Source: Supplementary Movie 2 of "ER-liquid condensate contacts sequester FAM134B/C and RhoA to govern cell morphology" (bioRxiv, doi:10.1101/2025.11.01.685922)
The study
The authors examine how FAM134B, an ER-phagy receptor embedded in the ER membrane, relates to PRKAR1A, a cytoplasmic protein that binds cAMP, in mouse pancreatic ductal adenocarcinoma (PDAC) cells.

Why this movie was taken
It is one of two FRAP (fluorescence recovery after photobleaching) series, one per fluorescent protein. Live PDAC cells stably express FAM134B-EGFP and mApple-PRKAR1A and were given forskolin (40 µM, 2 h), which raises cAMP. Only the FAM134B-EGFP signal is shown, in greyscale, by confocal microscopy. The white circle marks the bleached area, placed over a focus that carried both proteins before bleaching. Single panel. Frames labelled pre-bleach cover 0 to 3 s; bleaching follows, with no frames shown; frames labelled post-bleach run from 10 s to 49 s. Frames are 1 s apart within each part. Scale bar 5 µm.

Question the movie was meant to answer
After the circled area is bleached, does FAM134B-EGFP fluorescence there return, and if so how fast and how fully?

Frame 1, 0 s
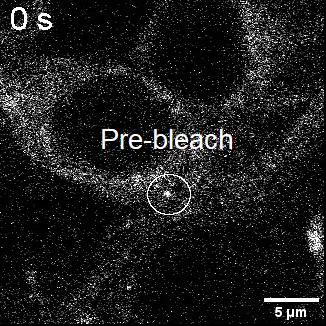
FAM134B sits in the ER membrane, and in these PDAC cells it is spread through the ER around the nuclei while also concentrated in a small focus, the structure about to be tested. FAM134B-EGFP forms a diffuse, grainy band around two large dark areas, most likely nuclei, and thins toward the cell periphery. Within the circle, at the outer edge of this perinuclear ER, one spot somewhat under 1 µm across stands out from the weaker signal around it.

From other work, FAM134B inserts into the bilayer through a reticulon-homology domain that bends membrane, and its cytoplasmic tail binds LC3; clustering of the receptor helps ER fragments bud off for autophagy. PRKAR1A, the regulatory subunit of protein kinase A, forms liquid-like condensates that cAMP promotes, which is probably why forskolin was used. This focus also carried PRKAR1A, though that channel is not shown.

Bleaching will ask whether the focus exchanges receptor with the surrounding ER. Return of signal to the spot would mean that unbleached FAM134B can enter it; little return would suggest tightly held receptor or membrane cut off from the network. For now the focus is intact, and nothing about its mobility can yet be read.

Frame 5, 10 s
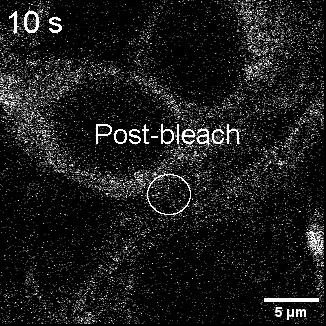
The FAM134B in the focus has most likely been made dark rather than removed: bleaching destroys EGFP's fluorescence but normally leaves the receptor and its membrane in place. Until 3 s the focus held its position inside the circle with only frame-to-frame flicker, so it was a lasting cluster on this timescale. By 10 s the spot is gone and the plain ER inside the circle keeps about half of its earlier signal. ER in a ring a micrometre or so outside has also lost about a third, while ER far from the circle has lost under a tenth. The bleaching light may have spread past the circle, or unbleached receptor may already have moved in and bleached receptor out during the unrecorded gap.

No bright focus has reformed, so any exchange up to now has not visibly refilled the cluster. Bleaching also hides the focus itself, so a later failure to return could mean slow exchange or that the structure moved or dissolved unseen. That second possibility is real here: another FAM134B spot, about 10 µm away and never bleached, was present from 0 to 3 s and is also missing after the gap.

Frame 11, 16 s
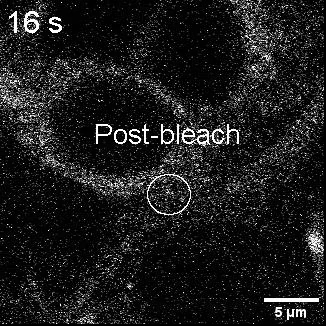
Fluorescent FAM134B is returning to the bleached ER. The plain ER inside the circle brightens frame after frame from 10 to 16 s, from about half to about three quarters of its pre-bleach level, and by 16 s it matches the ER just outside, which was itself dimmed. The side away from the nucleus gains at least as much as the side facing it, so this is a general refilling. Brighter specks near the centre come and go; none persists as a compact spot like the one before bleaching.

EGFP does not normally regain much fluorescence after strong bleaching, and new synthesis takes far longer than 6 s, so lateral diffusion through continuous ER membrane is the likeliest source. That would suggest that much of the receptor outside the focus is mobile and that the local ER is still connected. It does not show receptor entering the focus itself: ER passing through the same spot would brighten too. ER far from the circle shows no clear change.

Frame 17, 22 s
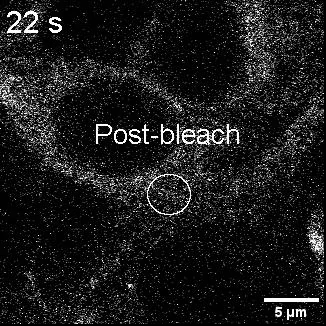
FAM134B has not rebuilt a visible cluster by 22 s, even though the weak ER-like signal inside the circle is about as strong as at 16 s and close to that of the thin ER beside it. From 16 to 22 s this signal mostly flickers around four fifths of its pre-bleach level, so the early recovery has slowed.

In other cells, freely diffusing ER membrane proteins cross a few micrometres within seconds to tens of seconds, so the mobile receptor may already have largely evened out across this 4 µm circle. A focus that took up receptor just as quickly should be reappearing. Its absence fits a cluster whose FAM134B exchanges slowly, perhaps held by receptor self-association or partner binding, though the focus could also have drifted out of the plane or dispersed.

A small spot well away from the circle, probably another FAM134B cluster, stays detectable, so noise alone need not hide a bright focus.

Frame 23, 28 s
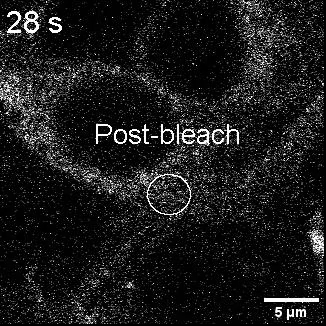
FAM134B keeps filling the plain ER at the bleached site but has not re-formed a bright cluster by 28 s. The label in the circle climbs slowly between 22 and 28 s to nearly its pre-bleach level. The half away from the nucleus, which receives little from the bright perinuclear ER, is also back near its starting value. The ER around the nucleus has crept a few tenths of a micrometre toward the circle, which may add a little on that side. Near-complete return fits a receptor pool that is mostly mobile in continuous membrane, and residual unbleached protein could account only for the part left at 10 s.

The original position of the focus is no brighter than ordinary grain in the ER. With the surrounding pool nearly refilled, a shortage of fluorescent receptor is an unlikely reason for the missing focus. Slow exchange into the cluster remains plausible, as does its dispersal or movement out of the plane.

The distant FAM134B spot dips at 25 s but is strong again from 26 to 28 s, so a focus of similar brightness should be detectable in the circle.

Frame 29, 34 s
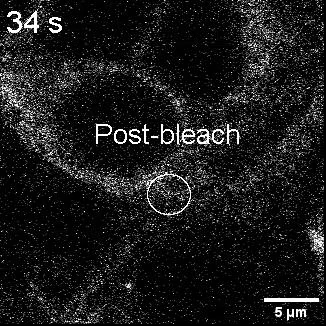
FAM134B now gathers in a weak, compact spot inside the bleached circle, though not where the focus was. From about 30 s a spot emerges on the side away from the bright perinuclear ER, roughly 1.3 µm from the original position. It is clearest from 31 to 33 s, with somewhat under half the contrast of the original focus, and fades a little by 34 s. The original position itself shows only ordinary ER grain.

If this is the old focus, it has shifted and is taking up fluorescent receptor slowly, over about 20 s after bleaching. It could equally be another, unbleached cluster moving in from outside the circle or from above or below the plane, or new receptor clustering.

The diffuse receptor in the circle holds at about nine tenths of its pre-bleach level, still fading from the nucleus-facing side outward much as the ER beside it does. The distant FAM134B spot stays in place and can be picked out in most frames, if faintly at 32 s. The contrast is now between a plain ER pool that has nearly refilled and a focus that has not returned at its place.

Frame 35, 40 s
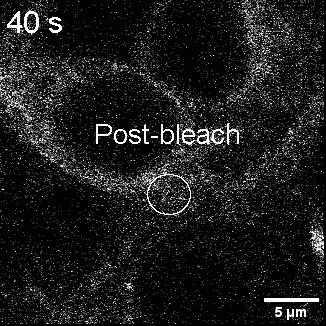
FAM134B remains concentrated in the weak spot away from the original focus position, 30 s into the post-bleach recording. The spot flickers at 35 and 36 s, is clear again from 37 to 39 s at about half the original focus's contrast, and weakens at 40 s. It stays within about 0.3 µm of where it was at 31 to 33 s, so repeated noise in one place is unlikely and a small, dim cluster is the better reading. It does not brighten steadily, as a cluster simply refilling with receptor would, and flicker or movement through the focal plane may explain the ups and downs.

The original position of the focus still shows nothing above ER grain. The diffuse receptor in the circle is back to about its pre-bleach level, helped somewhat by the perinuclear ER creeping toward it. ER far from the circle shows no visible run-down. The distant FAM134B spot dips around 38 and 39 s and is clear again at 40 s, so imaging light has not erased clusters generally. A focus that stayed in place and exchanged receptor quickly is now unlikely.

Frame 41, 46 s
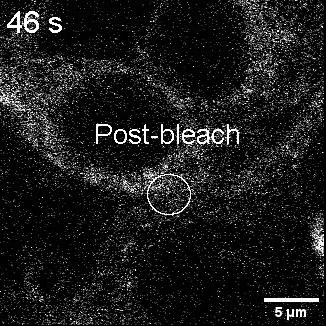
FAM134B's weak spot in the circle nearly disappears and then returns faintly between 40 and 46 s, and no bright cluster is rebuilt. The spot is barely distinguishable at 41 and 42 s, shows weakly at the same place around 44 and 45 s, and is hard to see in the 46 s frame. Because it recurs where it stood at 31 to 33 s and 37 to 39 s, a dim cluster hovering near the limit of detection or shifting in and out of the focal plane fits better than unrelated noise.

The nucleus-facing half of the circle is now brighter than before bleaching, because the labelled perinuclear ER has moved about 0.4 µm into it; this rise is movement and should not be counted as exchange. The half away from the nucleus stays at its pre-bleach level.

Two receptor pools fit this pattern: one mobile in continuous ER, which refilled within tens of seconds, and one in the original focus, which has not returned. Receptor self-association or binding to PRKAR1A could each slow exchange, and this channel cannot tell them apart. The distant FAM134B spot also flickers and is hard to pick out at 46 s.

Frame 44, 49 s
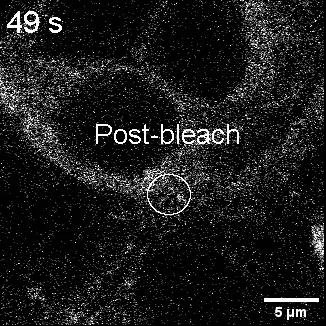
FAM134B is again concentrated in the weak off-centre spot, which now reaches its greatest brightness of the recording. From 47 to 49 s it stands out in each frame with about 60% of the original focus's contrast. It lies within about 0.3 µm of the place where it came and went from 30 s, so it is the same recurring site brightening. The original position of the focus, about 1.2 µm away, stays at the level of plain ER.

If this is the old focus, displaced, then fluorescent receptor has entered it over tens of seconds, more slowly than the surrounding ER refilled. The nearby ER moved only about 0.4 µm, so the focus would have had to travel on its own. An unbleached cluster drifting into the circle or the plane, or a newly formed one, would look the same. The brightness has waxed and waned and has no plateau when the recording ends, so it gives no final mobile fraction and does not show what PRKAR1A contributes. What is firm is that the original site did not recover while the ER around it did.

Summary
FAM134B sits in the ER membrane and, in other work, clusters to bend and bud off ER for autophagy. In these forskolin-treated PDAC cells it spread through the perinuclear ER and concentrated in a focus about 0.6 µm across, which held its place from 0 to 3 s. After bleaching, at 10 s, the focus was gone and the plain ER in the circle had about half its earlier signal. That diffuse signal rose steadily to about three quarters by 16 s, then more slowly, reaching roughly its pre-bleach level by 28 to 40 s. This fits receptor diffusing through continuous ER; perinuclear ER creeping about 0.4 µm toward the circle added some late signal on the nucleus-facing side. The focus did not return at its original position. From about 30 s a dimmer compact spot came and went about 1.2 µm away, clearest at 31 to 33, 37 to 39 and 47 to 49 s, when it reached about 60% of the original contrast. It may be the old focus displaced and partly refilled, or another cluster.

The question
The movie answers it partly. FAM134B-EGFP fluorescence in the plain ER of the circle returned substantially, most of it within 10 to 20 s of the first post-bleach frame. The focus did not return at its original position within 39 s: compare 0 s with 16, 28 and 40 s. In the companion PRKAR1A movie a bleached focus was bright again at its place by 16 s, so such recovery can be seen with this method. The focus therefore most likely exchanges FAM134B slowly and incompletely, if it survived in the plane. The recurring off-centre spot could be slow recovery, but its offset and flicker make that uncertain. One noisy focus, a recording gap and no visible PRKAR1A leave the half-time and mobile fraction of the focus unmeasured.

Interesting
The diffuse ER signal refilled while the focus did not, which suggests that mobile and clustered receptor pools coexist. Confidence is moderate for the mobile pool and low to moderate for the held one. Bleaching plain ER and many foci, with correction for imaging loss and cell movement, would test it, as would a FAM134B mutant unable to cluster.

A second FAM134B spot, about 10 µm from the circle and never bleached, was present from 0 to 3 s and missing from 10 s on. A focus can thus leave view without being bleached, so absence alone does not prove slow exchange. Confidence that it vanished is high; the cause, movement out of the plane or dispersal, is unknown. Z-stacks through the bleach would tell.

The off-centre spot lay about 1.2 µm from the bleached focus, whereas nearby ER moved about 0.4 µm and another distant FAM134B spot about 0.3 µm. Stage drift is thus an unlikely cause; the focus may have moved on its own, or a new or unbleached cluster arrived. Confidence is low. Tracking mApple-PRKAR1A, left unbleached, in z-stacks would show whether it is the same structure.

A bright, elongated FAM134B body about 3 µm long persisted at the edge of the field from 0 to 49 s. It could be stacked ER, receptor in lysosomes or part of another cell; confidence is very low. Markers for ER lumen, LC3 and LAMP1, or correlative electron microscopy, would distinguish these.

